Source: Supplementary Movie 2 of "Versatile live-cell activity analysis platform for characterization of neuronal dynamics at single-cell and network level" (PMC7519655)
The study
The authors build a chip carrying 19,584 electrodes (18 µm pitch, 1.8 × 3.5 mm) that can read all electrodes at once (full-frame mode) or a few hundred with lower noise, and test it on neuron cultures, brain slices and retina. No dye or fluorescent label is used.

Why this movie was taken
It is one of several whole-array recordings made to show which preparations the chip can map. An acute hippocampal slice, about 300 µm thick, from a 3-week-old mouse lies on the electrodes. 4-Aminopyridine was applied to induce seizure-like activity. The single panel is a voltage map, not a light image: each point is an electrode, and the signal is raw (not averaged), full-frame, band-pass filtered at 1–300 Hz to show local field potentials. Colour gives voltage from -500 µV (dark blue) through 0 (green) to +500 µV (dark red). Axes are in µm, with X increasing to the left. The clock above the map is in seconds (0.00 to 0.39 s), so playback is greatly slowed. Anatomical regions are not labelled.

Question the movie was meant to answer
Where and when do field potentials appear across the slice, and does their pattern change over time?

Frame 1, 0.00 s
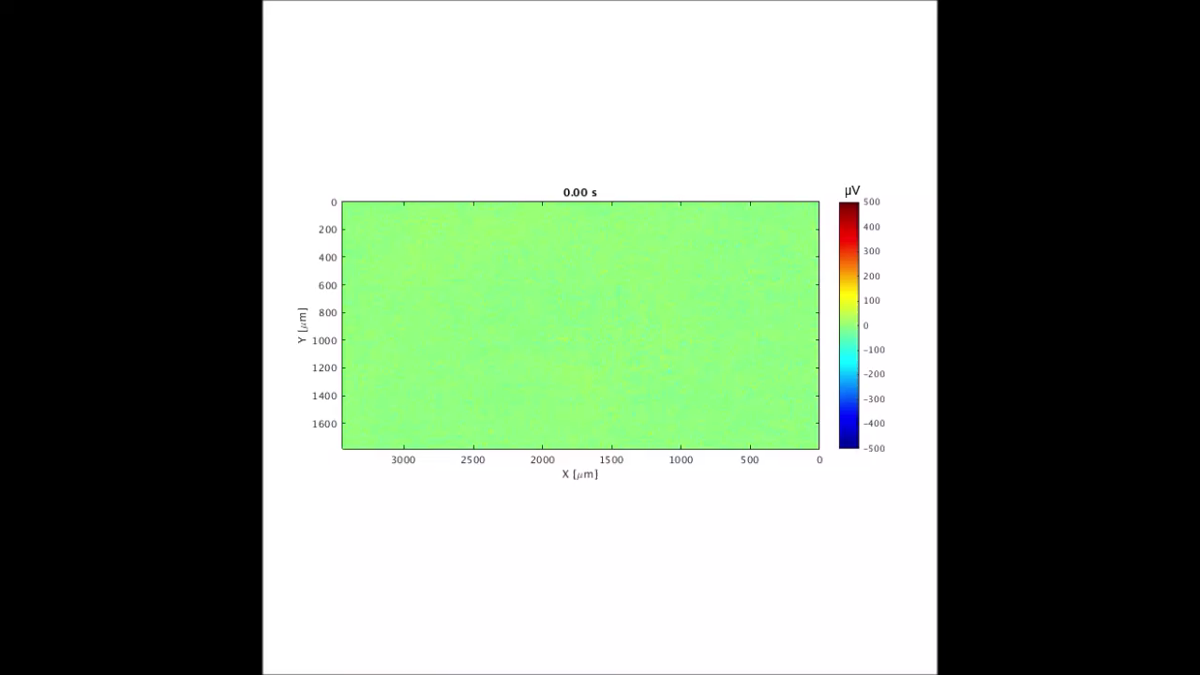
The hippocampal slice is resting between population discharges: nearly every electrode reads close to 0 µV, with no coherent field anywhere on the array. In the hippocampus, granule cells of the dentate gyrus excite CA3 pyramidal cells, which excite each other through recurrent collaterals and drive CA1, while GABAergic interneurons restrain them all. Because pyramidal cells lie in parallel, with somata in one layer and dendrites in others, synchronous synaptic input draws current into the cells at one depth (a negative field) and returns it at another (a positive field). These paired sinks and sources are what the 1–300 Hz band should reveal.

4-Aminopyridine blocks voltage-gated K⁺ channels, including the Kv1 type, so action potentials last longer and terminals release more glutamate and GABA. In other slice work this makes the network discharge in synchronous bursts. The movie asks where such a burst appears and how it travels.

For now, small, scattered deviations, slightly denser in the middle of the array, do not form a layer. They are probably electrode noise with perhaps some sparse local activity, and one frame cannot separate the two. Quiet here means a lack of synchrony; individual neurons could still be firing.

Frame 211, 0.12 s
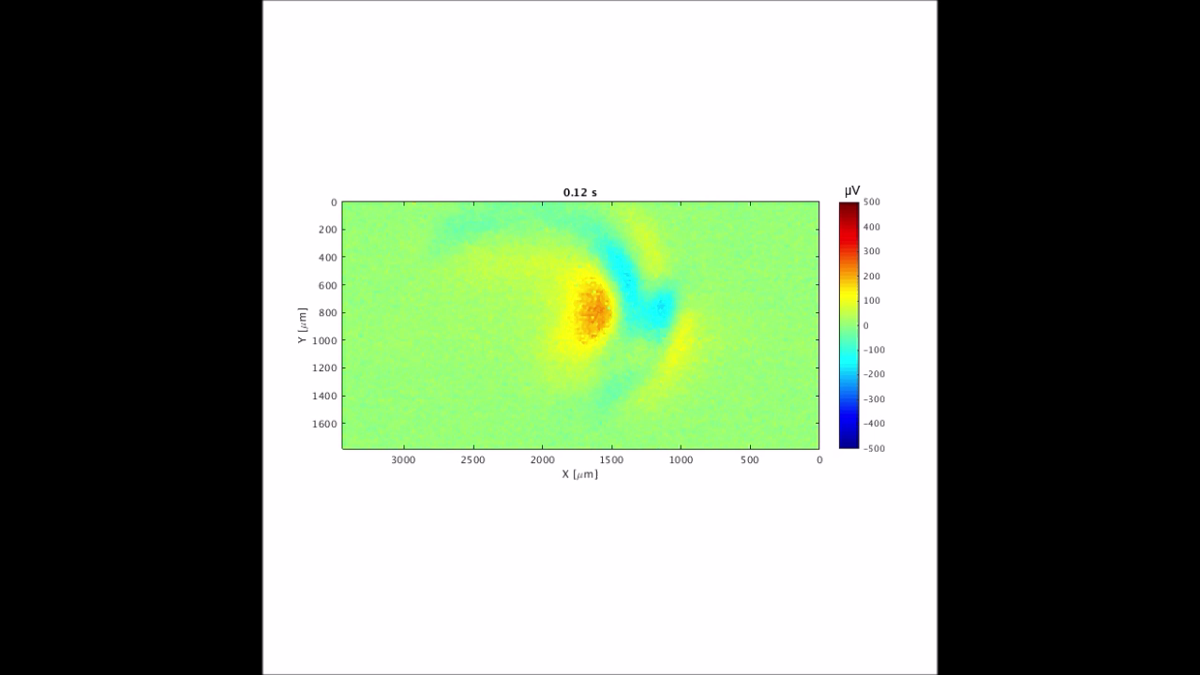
A synchronous population discharge is now starting at the sharp bend of a curved sheet of neurons, out of a faint build-up. The slice stays silent until about 0.10 s. A weak layered field of roughly 20–30 µV then appears along much of the arc within about 10 ms, without one clear leading point. Only at the bend does it become strong, the negative field there growing from about −15 µV to between −100 and −170 µV in the last 8 ms.

A positive field on the bend's concave side peaks near +200 µV, and weaker positive strips flank the outer edge. The longer limb remains between about −10 and −45 µV. This order is expected when aligned pyramidal cells take in current at one depth and return it at others. The arc probably follows the CA fields, with the bend as CA3, where recurrent excitation amplified by 4-aminopyridine could turn a weak, shared synaptic build-up into synchrony; the limb could be CA1.

Voltage alone cannot separate dendritic excitation from somatic firing, and because 4-aminopyridine also boosts GABA release, inhibitory currents may contribute to the positive field. The array's far ends stay near zero, so the discharge is regional.

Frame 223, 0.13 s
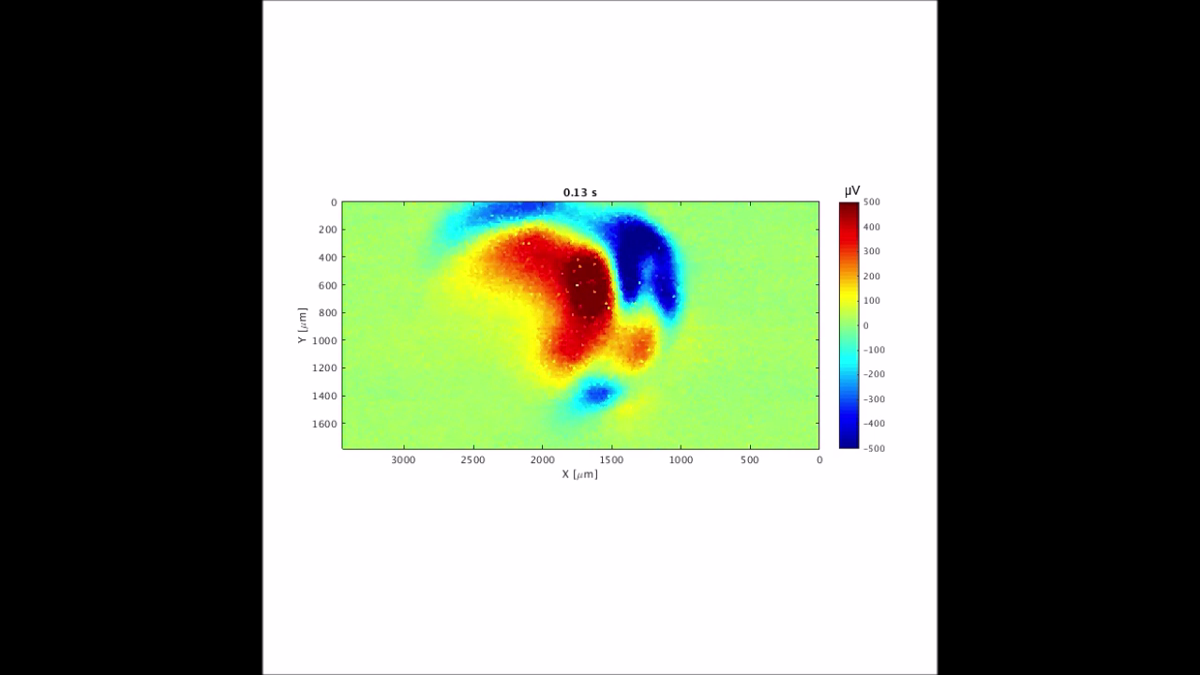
Recurrent excitation has turned the weak field into a large population discharge within roughly 10 ms. The sink deepens first at the sharp bend, the probable CA3, then spreads several hundred µm along the arc toward the longer limb, overrunning the outer positive strip there. The inner field and the bend's sink both reach the ±500 µV scale limit, so their true peaks are hidden. Such speed fits firing cells recruiting neighbours through axons and synapses, and is too fast for K⁺ diffusion alone.

Behind this advance, tissue at the base of the bend reverses from negative to about +200 µV, and the sink divides into two prongs around a less negative strip. The prongs could be excited basal and apical dendrites flanking a pyramidal layer, with return current or inhibition between them.

The longer limb, perhaps CA1, strengthens later to about −300 µV, as Schaffer collateral drive would predict. A separate negative patch below the bend also deepens, while distant tissue stays near zero.

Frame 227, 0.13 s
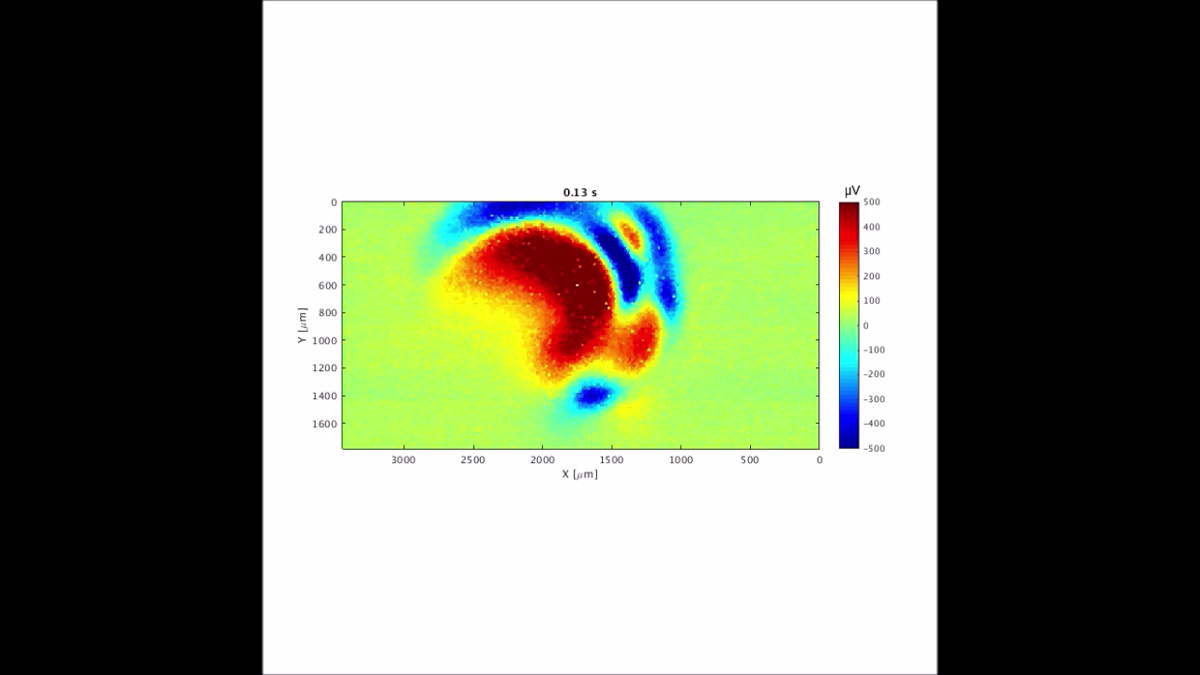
The discharge now engages the longer limb strongly, while the tissue of the bend sorts into layers, all in about 2 ms. Along the limb, probably CA1, the sink deepens to roughly −450 µV and its inner positive field passes the +500 µV limit. The paired growth suggests that more aligned pyramidal cells are drawing current in at one depth and returning it at another.

In the bend, a strip that was near −500 µV reverses to about +250 µV between two persisting sinks. This strengthens the idea of a cell-body layer flanked by excited dendrites: in other work CA3 recurrent axons contact both the basal and the apical dendrites of neighbouring pyramidal cells (PMC3884140). A swing of some 700 µV in about 2 ms is as fast as synchronous firing. The positive strip itself could be passive return current, basket-cell inhibition or repolarisation, which voltage alone cannot separate.

The reversed base of the bend also grows more positive, but tissue between it and the new strip stays negative, so reversal is not one continuous front. The separate negative patch deepens too, while distant tissue remains quiet.

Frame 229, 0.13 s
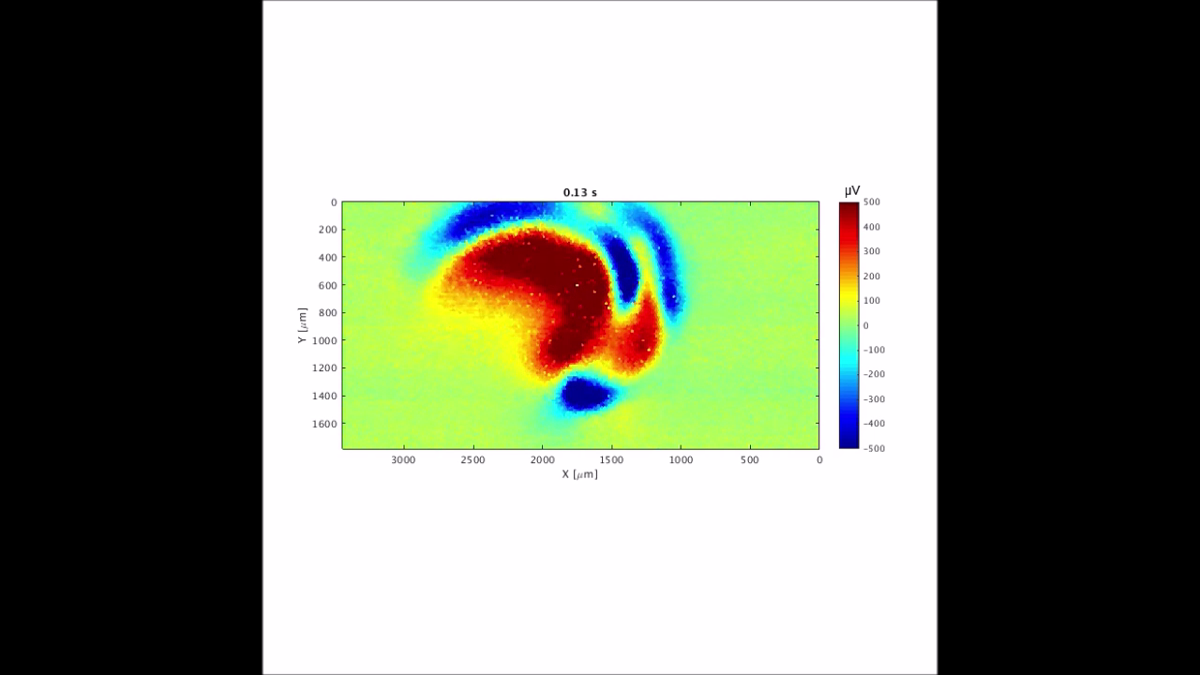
The discharge is travelling along the longer limb, away from the bend, rather than strengthening everywhere at once. The limb's deepest sink moves roughly 200–300 µm outward in about 2 ms, with its leading edge advancing somewhat less and the inner positive field extending alongside, while tissue it leaves near the bend recovers to about −100 µV. That is roughly 0.1–0.15 m/s, slower than the 0.2–0.4 m/s at which single CA3 axons conduct in other work (PMC3884140). This fits successive groups of pyramidal cells, probably in CA1, each taking time to be driven to fire through Schaffer collaterals or local axons and then repolarising or being inhibited.

In the bend, the separate positive strip fades at its far end, while the base strengthens to about +400 µV and extends a positive tongue between the two sinks. The earlier gap has therefore closed: base and strip now form one continuous layer, supporting return current or inhibition along a shared cell-body layer.

The separate negative patch grows and passes −500 µV, so its cells peak later than the bend. It could be the hilar end of CA3 or part of the dentate gyrus; without anatomy, its input remains unknown.

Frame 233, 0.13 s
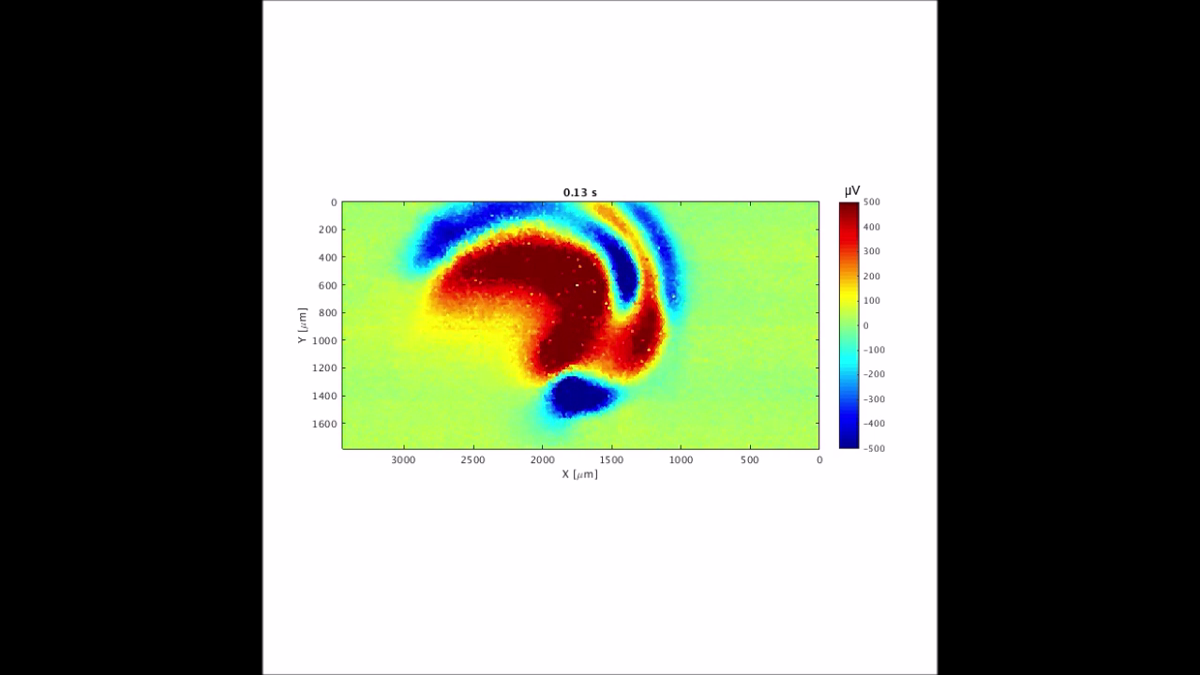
The bend's cells are repeating a very fast reversal while the discharge keeps moving along the longer limb. The positive strip between the two sinks, which had faded at its far end, is back at about +200 to +250 µV and now runs from the base, itself near +500 µV, to the array edge. All of this falls within one 10 ms clock step. GABA-A currents usually decay more slowly, so synchronous firing probably contributes: a population spike could briefly make the cell-body layer negative, after which return current from excited dendrites makes it positive again. Alternating synaptic inputs could do the same.

The outer sink weakens to about −300 µV while the inner one persists, so the two dendritic zones probably receive partly separate input.

In the limb, probably CA1, the sink and its inner positive field advance roughly another 200 µm, supporting sequential recruitment. The separate negative patch also widens, mainly away from the bend, so its neurons are still being recruited.

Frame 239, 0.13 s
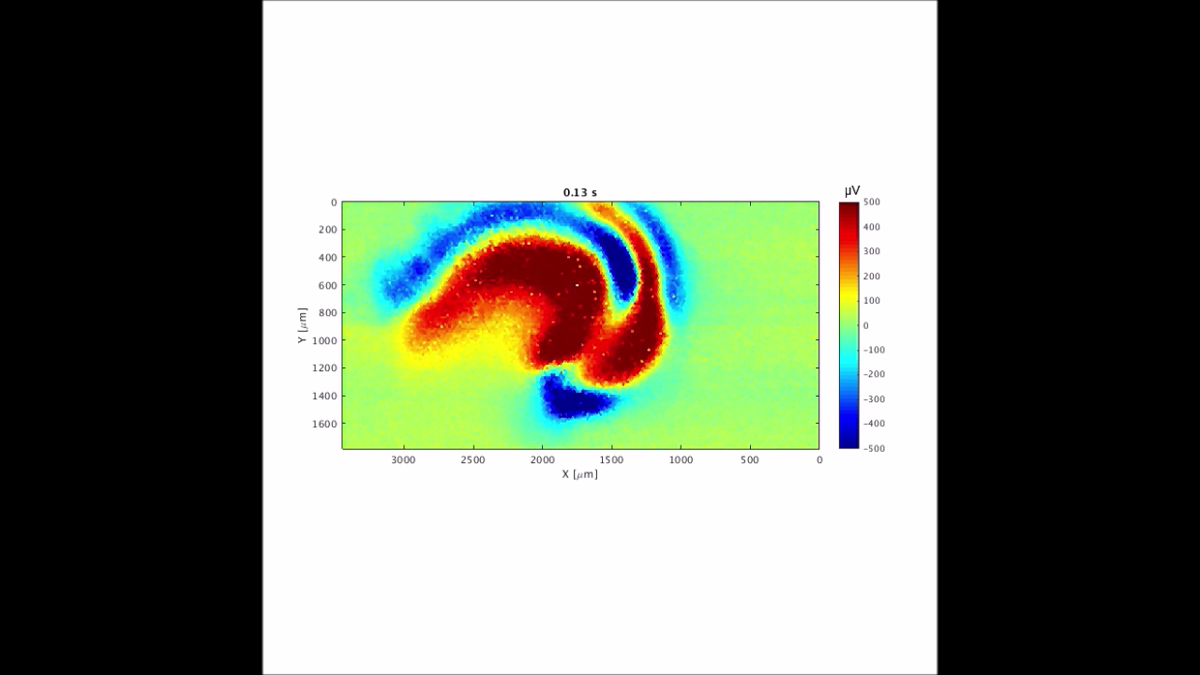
The discharge keeps travelling along the longer limb but weakens as it goes: its leading sink moves another 200–300 µm, toward what may be distal CA1 or the subiculum, yet falls from about −450 to −300 µV. Fewer cells, or cells firing less in step, are probably being recruited there. Behind this front, the limb's sink first shallows, then returns to about −300 µV and joins the bend's inner sink. The limb is therefore not simply repolarising after one pass; the bend's repeated firing may be sending a second volley through Schaffer collaterals.

In the bend, the presumed cell-body layer becomes more positive along much of its length, with the strip nearing +500 µV and the base widening past it, while both flanking sinks persist, as return current from excited dendrites would predict.

The separate negative patch first grows toward the inner positive field, then its bend-facing part returns to near zero or slightly positive, while the rest stays below −500 µV. Its cells may be starting the same layered reversal, later than the bend.

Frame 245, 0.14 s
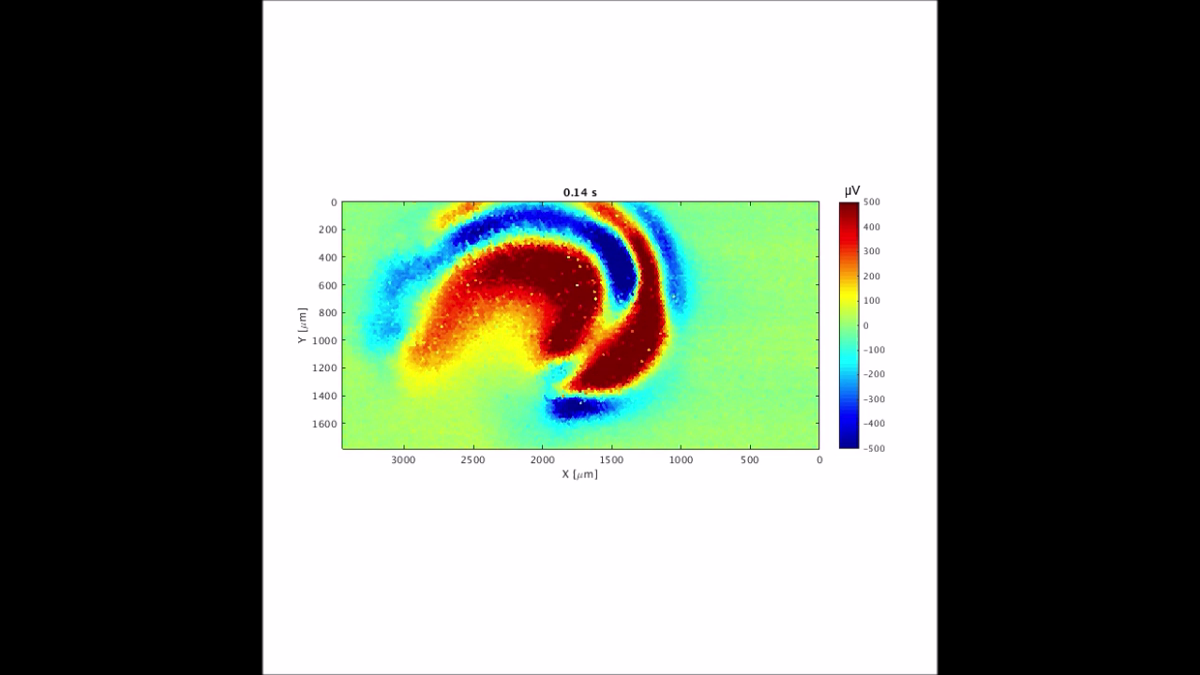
The longer limb, presumably CA1, is repeating the layered reversal seen in the bend. Behind the travelling front its sink deepens from about −300 to −450 µV and shifts slightly inward, while a new positive strip, about +200 to +300 µV, appears along its outer edge. One reading is that the cells' somatic firing gives way to sustained Schaffer-driven current into the apical dendrites, with return current leaving near the cell-body layer. This supports continued drive from CA3, though inhibition around the somata could also contribute.

The leading sink moves about 300 µm farther but fades to roughly −200 µV, and the inner positive field there weakens, so recruitment is losing strength or synchrony.

At the base of the bend, the positive layer passes +500 µV and pushes a tongue into the separate negative patch. The patch's part nearest the inner field recovers to about −100 µV, leaving a strip near −500 µV on the far side. The layered reversal suspected there is now clear, suggesting this patch continues CA3 toward the hilus.

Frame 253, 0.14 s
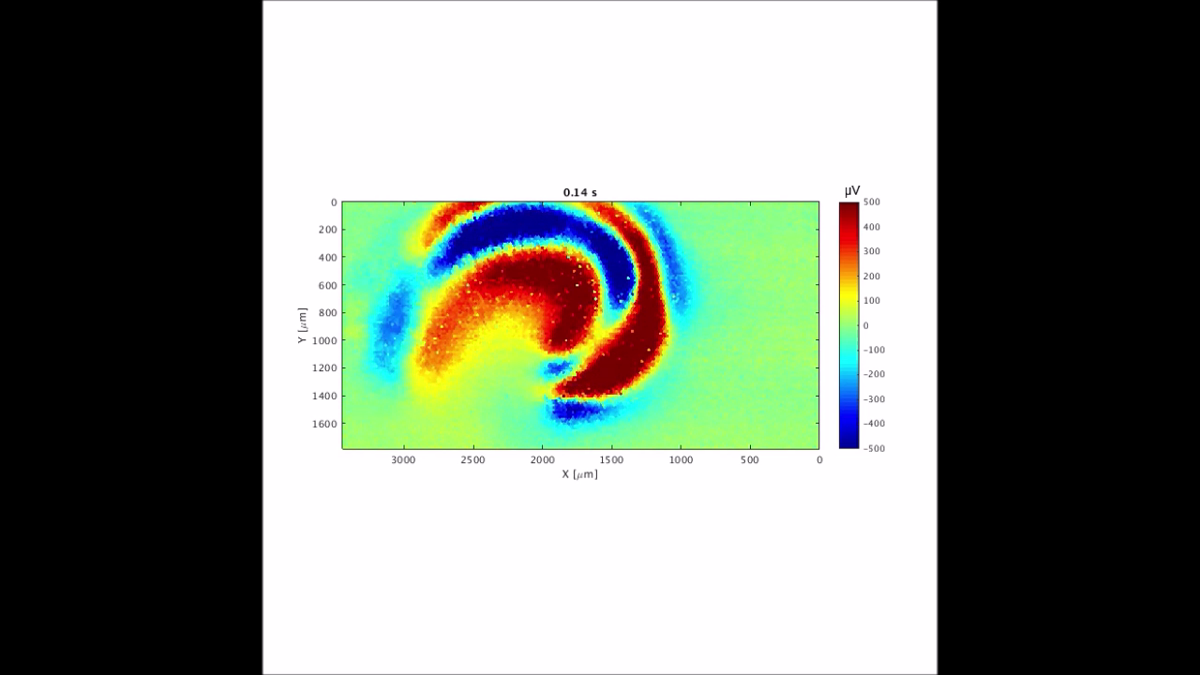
The longer limb, presumably CA1, is now in the same layered state as the bend, and this second phase is following the travelling front. Its sink passes −500 µV, shifts inward into space the inner positive field held, and forms one deep band with the bend's inner sink. The outer positive strip rises past +400 µV and extends 100–200 µm along the limb. Paired growth like this fits strengthening current into apical dendrites, with return current near the cell bodies, more than inhibition alone.

The leading sink moves roughly 200 µm farther and separates from that band. Cells between them are probably switching from firing to the dendritic phase. It also deepens slightly, to about −250 µV, so the earlier fading was not a steady decline.

In the separate patch, the positive tongue pushes through, and the side nearest the inner field turns negative again, to about −300 µV, while the far strip weakens. Two sinks now flank a source, strengthening the view that the patch continues CA3.

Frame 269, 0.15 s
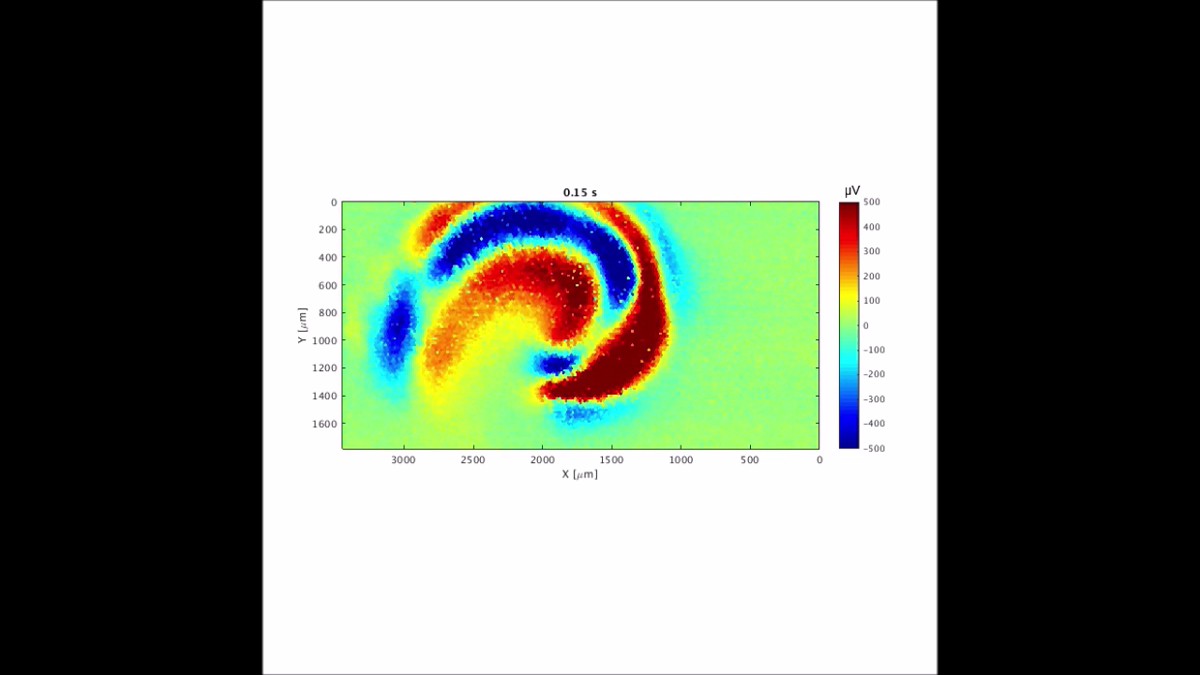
The discharge's front has stalled and is strengthening in place. Its leading sink stays near its earlier position in presumed distal CA1 or subiculum but deepens from about −250 to −450 µV, remaining separate from the main band at the end. Neurons there are probably being driven more strongly or more synchronously by CA1 axons and local connections; a change in cell layout at the CA1–subiculum border could explain the halt, though without anatomy this is a guess.

Behind it, inward current shifts toward the inner side of the arc. The bend's outer sink fades to roughly −150 µV and the separate patch's far sink to about −200 µV, while the patch's inner sink passes −450 µV and its positive layer extends about 100 µm. In CA3 this would mean basal excitation decaying before apical excitation, favouring separate inputs.

The limb's inner positive field weakens while its sink stays near −500 µV, so the dendritic phase persists but is starting to ease.

